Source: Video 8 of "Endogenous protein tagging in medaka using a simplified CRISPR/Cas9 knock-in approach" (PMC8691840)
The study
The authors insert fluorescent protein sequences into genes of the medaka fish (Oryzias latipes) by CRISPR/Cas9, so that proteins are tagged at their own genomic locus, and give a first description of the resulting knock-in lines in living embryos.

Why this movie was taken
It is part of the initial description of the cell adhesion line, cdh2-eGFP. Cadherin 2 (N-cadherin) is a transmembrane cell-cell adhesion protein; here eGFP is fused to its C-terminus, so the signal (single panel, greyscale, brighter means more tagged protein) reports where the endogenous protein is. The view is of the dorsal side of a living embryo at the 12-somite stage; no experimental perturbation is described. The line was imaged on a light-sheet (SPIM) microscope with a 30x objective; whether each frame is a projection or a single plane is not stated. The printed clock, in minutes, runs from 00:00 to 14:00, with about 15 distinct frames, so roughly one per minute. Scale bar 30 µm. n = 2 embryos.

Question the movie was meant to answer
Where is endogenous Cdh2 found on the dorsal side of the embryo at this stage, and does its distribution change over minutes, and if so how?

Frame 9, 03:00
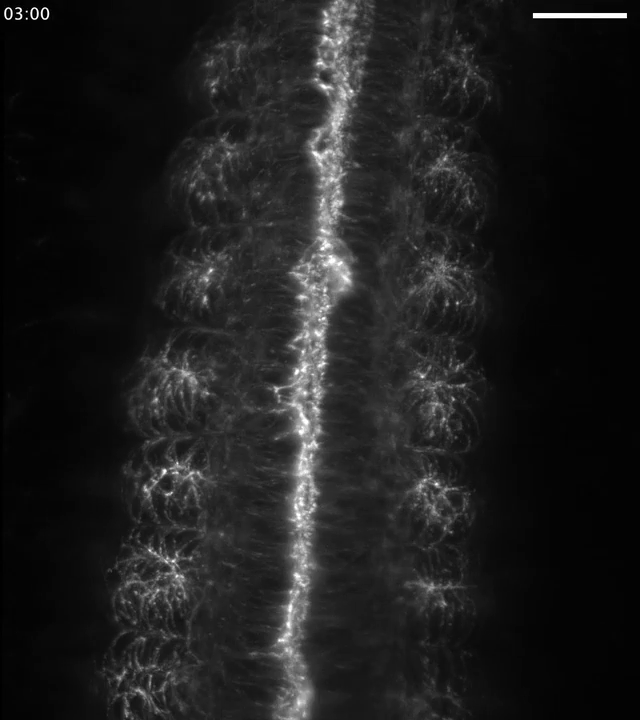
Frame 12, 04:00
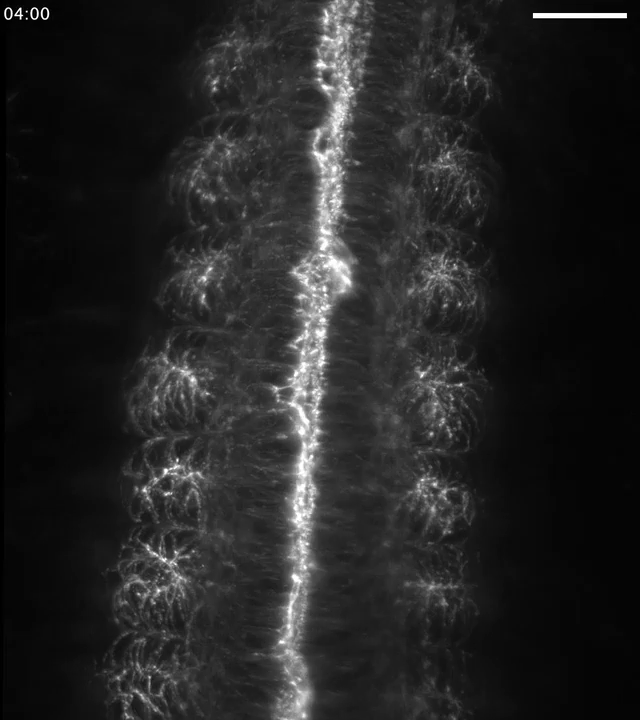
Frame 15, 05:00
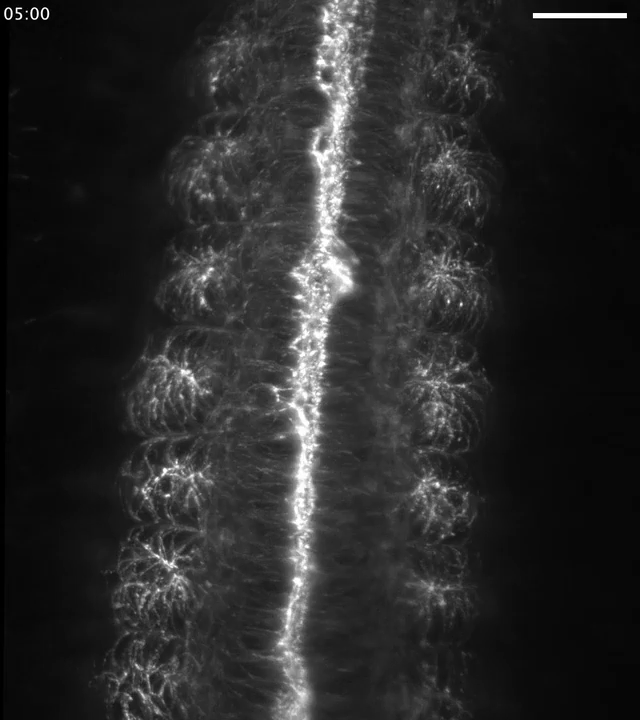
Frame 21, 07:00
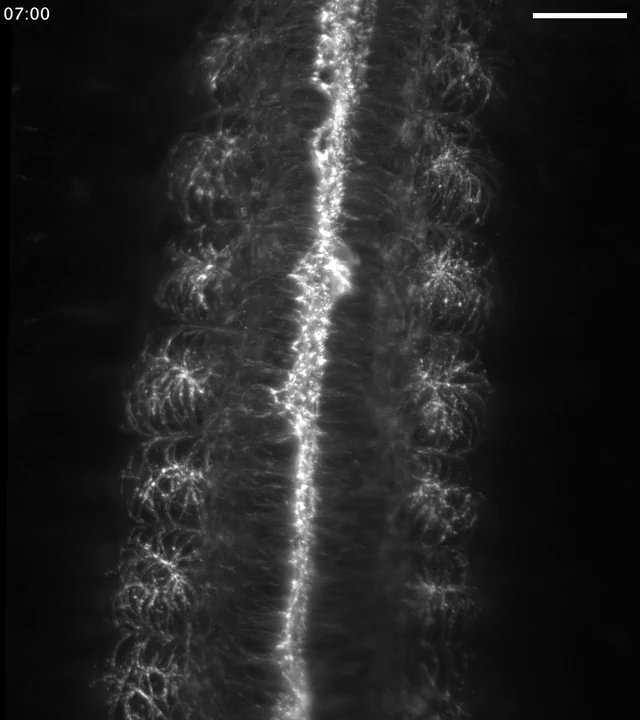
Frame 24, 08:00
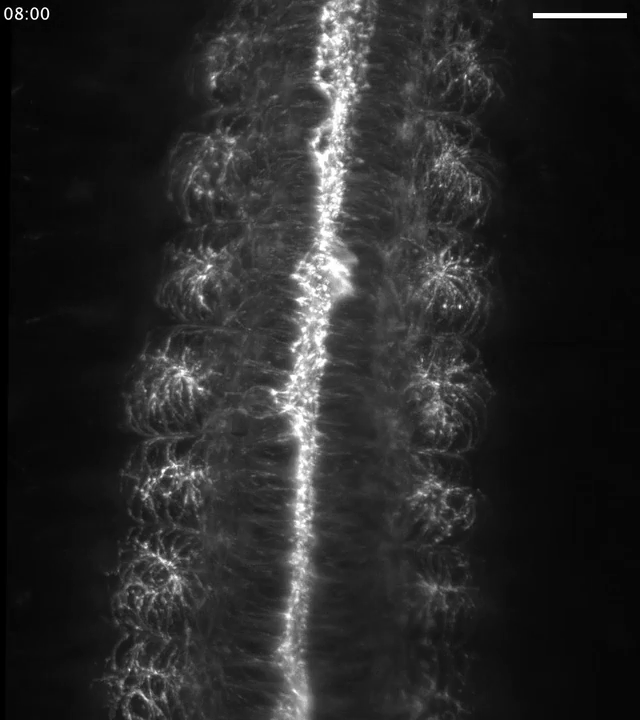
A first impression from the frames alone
A rounded cell held to the midline Cdh2 band by a Y-shaped contact, with no furrow through the movie. Seen: a rounded outline about 10 µm across is hinted at from 01:00 and is clear from 05:00 to 14:00. It joins the band through a Cdh2-rich fork on its midline side, and a thin membrane runs on from its outer side from about 08:00-12:00. Its size stays about the same and no furrow or second outline appears. Known: neuroepithelial cells usually round at the apical surface while keeping apical contacts and often a thin basal process. Unusual here: the cell body sits several µm outside the band, on a bright stalk. Inference: it may be dividing away from the midline while keeping an apical leash, be a cell held in rounding, or be a cell leaving or entering the epithelium. A Y-shaped Cdh2 stalk could be a junction pulled out under load by cortical rounding.

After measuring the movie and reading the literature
One rounded cell beside the forming neural midline
In one living medaka embryo, one cell outline beside the future spinal canal goes from oval to nearly round next to a small Cdh2-rich fork on the midline; it may well be a cell rounding up to divide, although division was not seen, and the fork was there before the rounding and shows no sign of being stretched by it.

The tests that would settle this are missing. There is no nuclear marker, no z-stack and no footage of a division, so mitosis and physical attachment cannot be shown. Everything below concerns one cell outline in one embryo.

At 12 somites the medaka spinal cord is expected to be a rod of elongated cells meeting at a Cdh2-rich midline. The first reader picked out a rounded outline beside a bright fork. It is in the pixels: from 5 min it is the best ring in the neuroepithelium in all five frames tested, though not at 1 or 3 min. It is about 10 µm across.

The outline changes shape. Its width-to-height ratio falls from 1.2-1.3 to about 1.1 by 4-6 min while its area stays level. This looks like a cell rounding up. No furrow follows by 14 min, which is not long for metaphase and is no evidence of arrest.

The fork is a small triangle of bright Cdh2 around a dark gap. It is complete in the first frame, before the outline is round. Its tip moves left, but the adjacent band moves left by nearly as much (1.19 against 1.03 µm). The tip-to-band distance has no steady rise over the film, although it does grow from 3.5 to 6.1 µm in the last six minutes. A junction pulled out by rounding is therefore not supported; no force was measured.

The simplest account is a progenitor rounding to divide close to its apical contacts. A second rounded profile, with no fork, sits against the band further up, by eye only. In zebrafish, rod cells round and divide near the midline, and live Cdh2-GFP shows similar midline and corner enrichment. Some later progenitors divide off the surface, one still attached.

Several measurements go against it. At 6-7 min the band beside the ring, and the tissue right of it, change abruptly (correlation 0.70 and 0.69), while the ring and left neighbours do not. Most of the rounding comes earlier, but two lower edges overlap at 5-7 min and the early traces are noisy. Two of 58 control sites changed shape as much. A local depth change is therefore a serious rival, at about 25%.

The paper uses the movie only to show that the line works. Figures 1 and 2 and the supplements viewed show no 12-somite embryo. The only other cdh2 movie is a late-stage stack. What is left as new is one medaka example of a known kind of behaviour.

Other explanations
1. A focus or depth change brings a round cell's equator into view, with little real rounding: about 25%. For: at 6-7 min the band beside the ring falls to a correlation of 0.70 (otherwise 0.81-0.93) and the tissue right of it to 0.69; the band edge moves about 6 px; two lower edges overlap. Against: most of the shape change precedes that step; the ring tile itself stays at 0.91; other tiles (left neighbours, caudal band, somite) show no drop, so it is not a whole-frame refocus. Similar drops occur elsewhere (rostral band 0.62 at 8-9 min), so local depth changes do happen in this movie.
2. Unrelated membranes, or ring and fork at different depths: about 9%. For: projection status unknown. Against: the ring persists 9 min and moves with the fork, but neighbours also drift caudally.
3. A cell leaving or entering the epithelium, or dying: about 8%. For: off-midline position. Against: no net retreat from the band, which moves with it; no shrinkage.
Separate add-on, not exclusive: the first reader's junction pulled out by rounding, about 5%. Against: fork precedes rounding and the band moves with it. For: distance rises at 8-14 min. No force was measured.

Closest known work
Nearest: PMC7774892 (opened by passages), zebrafish neural rod, live Cdh2-GFP. Same: Cdh2 at the midline and cell corners; mitosis near the midline; neighbours contacting the dividing cell; Cdh2 then in the furrow. Differs: zebrafish, division captured, no fork described in the passages read. Its off-midline divisions (49% at 5 µm or more, >25 hpf) are in mpp5a morphants. Left as new: one medaka example beside a pre-existing Cdh2 fork, division unseen.
PMC5356445 (opened by passages): non-apical mitoses about 3% of zebrafish spinal divisions at 24-48 hpf, spinal ones losing apical contact; one telencephalic progenitor kept it. Later stage, no cadherin label.
PMC3623869 (opened by passages): rod cells round and divide close to the midline, sisters separate within 30 min. No Cdh2 imaging of the kind here.
PMC5994761 (opened by passages): N-Cad enriches apically by about 14 somites and forms opposing apical foci. Not about rounded cells.
PMC7132200 (opened by passages): E-cadherin is downregulated as fly pseudostratified cells round. Different cadherin and animal.
PMC11744050 (title and opening only): alpha-catenin and resisting apical rounding.

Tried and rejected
Stretched stalk: no monotonic lengthening, and the band moved with the fork; the rise from 3.5 to 6.1 µm at 8-14 min goes the other way and keeps a small probability.
Chance circle: rejected from 5 min, not for 1 and 3 min.
Tracer artefact: 2 of 58 control points change as much, so the rounding is unusual but not beyond chance for a site chosen after the fact.
Whole-frame refocus at 6-7 min: rejected, only some tiles drop; a local depth change is not rejected.
Global drift: at most about 1.2 px against about 4 px locally.
A brightest-pixel apex tracker jumped to the band at 9 and 12-14 min and was replaced by a tighter box.
A rim-versus-interior measure did not detect the second rounded profile, which therefore rests on the eye alone.
Saturation is under 0.5% of pixels; mean brightness varies 27-42 grey levels, so values were normalised.

